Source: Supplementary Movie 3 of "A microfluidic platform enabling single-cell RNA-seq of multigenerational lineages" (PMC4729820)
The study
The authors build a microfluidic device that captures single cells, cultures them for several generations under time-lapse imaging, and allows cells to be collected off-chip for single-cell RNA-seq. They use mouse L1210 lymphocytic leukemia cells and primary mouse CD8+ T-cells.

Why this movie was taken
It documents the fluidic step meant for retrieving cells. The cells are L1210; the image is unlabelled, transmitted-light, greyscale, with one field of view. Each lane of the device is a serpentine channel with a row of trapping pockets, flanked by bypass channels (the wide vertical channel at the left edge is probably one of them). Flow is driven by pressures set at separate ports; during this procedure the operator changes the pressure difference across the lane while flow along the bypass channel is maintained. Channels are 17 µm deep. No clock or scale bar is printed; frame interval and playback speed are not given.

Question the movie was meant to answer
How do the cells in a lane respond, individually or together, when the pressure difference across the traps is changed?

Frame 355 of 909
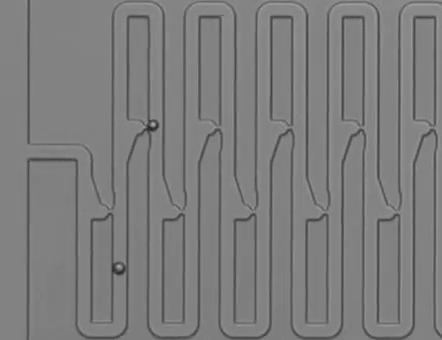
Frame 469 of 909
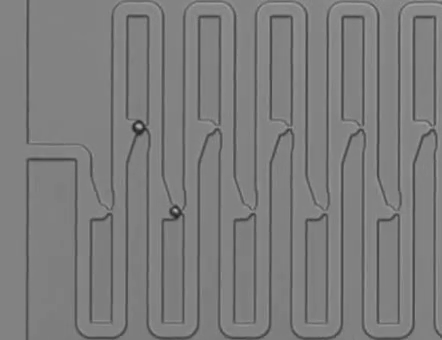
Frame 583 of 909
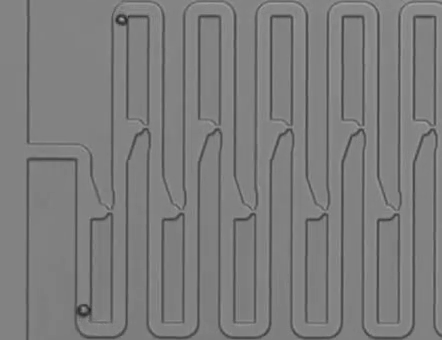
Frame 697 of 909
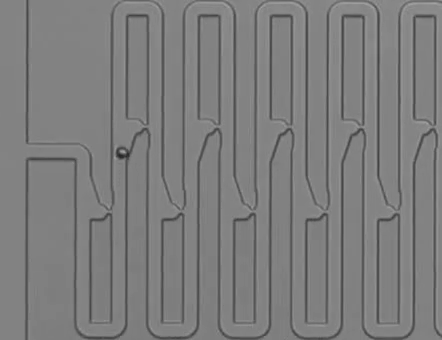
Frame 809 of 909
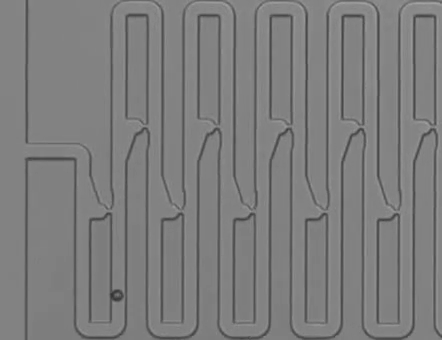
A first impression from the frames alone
The fourth cell lodges from behind only at gaps reached after a full loop, never at the first gap passed after leaving its seat. Frames and notes: the fourth cell passed a gap straight from its seat four times (third gap before frames 52 and 208, second gap near 518, first gap near 777) and never lodged. It reached a gap after a loop twice (second gap by 337, first gap by 648) and lodged both times. Before the first lodging it lies close to the gap-side wall (frame 311), whereas cells just off a seat lie nearer the opposite, tapered wall (frames 26-27, 182). Inference: under reverse flow, the larger stream through a pocket's own gap joins the smaller loop stream and squeezes loop-borne cells onto the opposite wall, which is where the next gap opens. A cell leaving its seat rides the gap stream and stays away from that wall. If so, travel history decides lodging, which is more specific than the chance path difference in the notes. Cells from deep pockets would be most at risk of being held during retrieval. The third cell made one such loop-borne pass (frames 311-337) without lodging, so history alone is not sufficient.

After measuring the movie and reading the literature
Looping cells can snag behind empty traps
In one release movie, cells that reached an empty trap's gap after travelling round a loop ran closer to the wall with the gap than cells fresh from a trap, and two of three such passes, both by one cell, ended with the cell held on the gap, against none of nine.

The decisive test, many releases of measured cells by both routes, cannot be run on this movie, and no other movie of the paper tests the effect. What follows rests on four cells, 12 gap passes and two lodgings by one cell.

During release, reversed flow carries L1210 cells back past the narrow gaps of empty traps. Does a cell's route to a gap decide whether it sticks there? I tracked all four cells. Of nine passes by cells just out of a seat, none stuck. Of three passes by cells that had travelled around a loop, two stuck, both the fourth cell. It stopped at the second gap from frame 315 until reversal near 357 while other cells kept moving. It stopped at the first gap at 643-649 only, then drifted onward, so the second hold is shorter than first described and could partly reflect an operator's flow cut. The same cell passed both gaps from a seat, once within half a pixel or so of its held position. p=0.045 over all passes, 0.067 for the fourth cell, with passes not independent.

The position claim is stronger. Before the gap, seat-released passes averaged 7.7-9.2 px from the gap wall and loop-borne ones 5.7-6.6 px, at similar speed. Loop-borne cells were displaced sideways at the junction. A loop carries about a third of the flow and the empty gap the rest.

The cause is inferred. A flow calculation on traced geometry squeezes the loop stream against the gap wall. Small loop discs lodge near the observed spot and seat discs pass. But loop discs of 4.2 px radius and above also pass, whereas the fourth cell measures about 4.5 px; the model exaggerates the separation; and measured seat-released centres still lie on streamlines entering the gap. Softness was not modelled. The third cell's free passage after a loop shows history is not sufficient. It is larger, but the fourth cell was plugging the second gap at that moment, so size is not isolated.

The paper text and figures I read do not report this; its streamline figure, read backwards, contains the squeezed stream. I did not open Supplementary Fig. 2 as an image. Pinched flow is already used for sorting and re-trapping in empty traps is a known nuisance. The new part is small: travel history measurably sets a cell's distance from the next gap during reverse release in this device, and may permit lodging.

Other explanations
1. Cell 4 is special (small, soft or sticky), ~35% as a needed contributor. For: both lodgings are cell 4; smallest apparent diameter (13.35 v 14.1-14.9 px); larger cell 3 passed after its loop. Against as sole cause: cell 4 passed 4 of 4 times from seats, including both gaps that held it. The two size measures disagree: cells 2 and 4 share a 4.5 px ring radius. Cell 2 made no loop-borne gap pass, so it is no control.

2. Chance path difference, ~20%. For: n=2 lodgings, near-miss at frame 769. Against: separated positions.

3. Gap 2 already plugged when cell 3 passed gap 1. Cell 4 blocked gap 2 from frame 315, and cell 3 passed gap 1 at ~319, so the stream that would squeeze cell 3 was altered at the last moment. This confounds the only loop-borne pass without lodging, ~25% that it explains it. Against: cell 3 was already ~0.8 px further out than cell 4 at frame 313, before the plug, and stayed ~0.9 px out. So 'cell 3 passed because it is larger' is unproven.

4. The second hold is only the operator cutting flow after cell 3 left at 641-643, ~20% for that event. No other moving cell was in view. Against: cell 4 stopped at the gap, ~1 px closer to the wall, then moved on ~2 px/step in the SAME direction before stopping at 665-671 and reversing. If true, only one lodging remains.

5. Flow speed, ~5%: approach speeds overlap.

6. Tracking or splice artefact, <2%: drift under ~1 px, corrected; events seen directly.

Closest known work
Nearest: PMC5002493 (opened), an asymmetric pinched-flow simulation: cells entering one branch are aligned along one sidewall and choose outlets by size. Same physics. Left as new: the same effect arising unplanned in a trap array run backwards, with route deciding position.

PMC4872524 (opened) says Tan and Takeuchi beads must be released in a set order to avoid re-trapping in empty traps downstream. Same kind of problem; capture in trap seats, not behind gaps in reverse flow.

PMC4070438 (opened): smaller cells trapped while a larger one travelled past. Loading, not release.

PMC9416254 (opened): resistance-based serpentine trap chip; the keywords returned only references. PMC7143322 (abstract only): selective retrieval by dielectrophoresis.

Eight searches found no report of travel history deciding rear-side lodging. Tan and Takeuchi 2007 was not read.

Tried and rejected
Detection without registration failed on channel-edge residue; sub-pixel registration fixed it. Late frames still gave edge peaks, removed by a strength cut. Approach speed was tested and rejected. 'History alone' is rejected: cell 3 passed after a loop. 'Size explains cell 3' is not established: gap 2 was plugged at that time. Dark-ring radius was too coarse (0.25 px bins, SD 0.2-0.9) to calibrate size and conflicts with the model cut-off. Absolute time cannot be given because the frame interval is unknown.

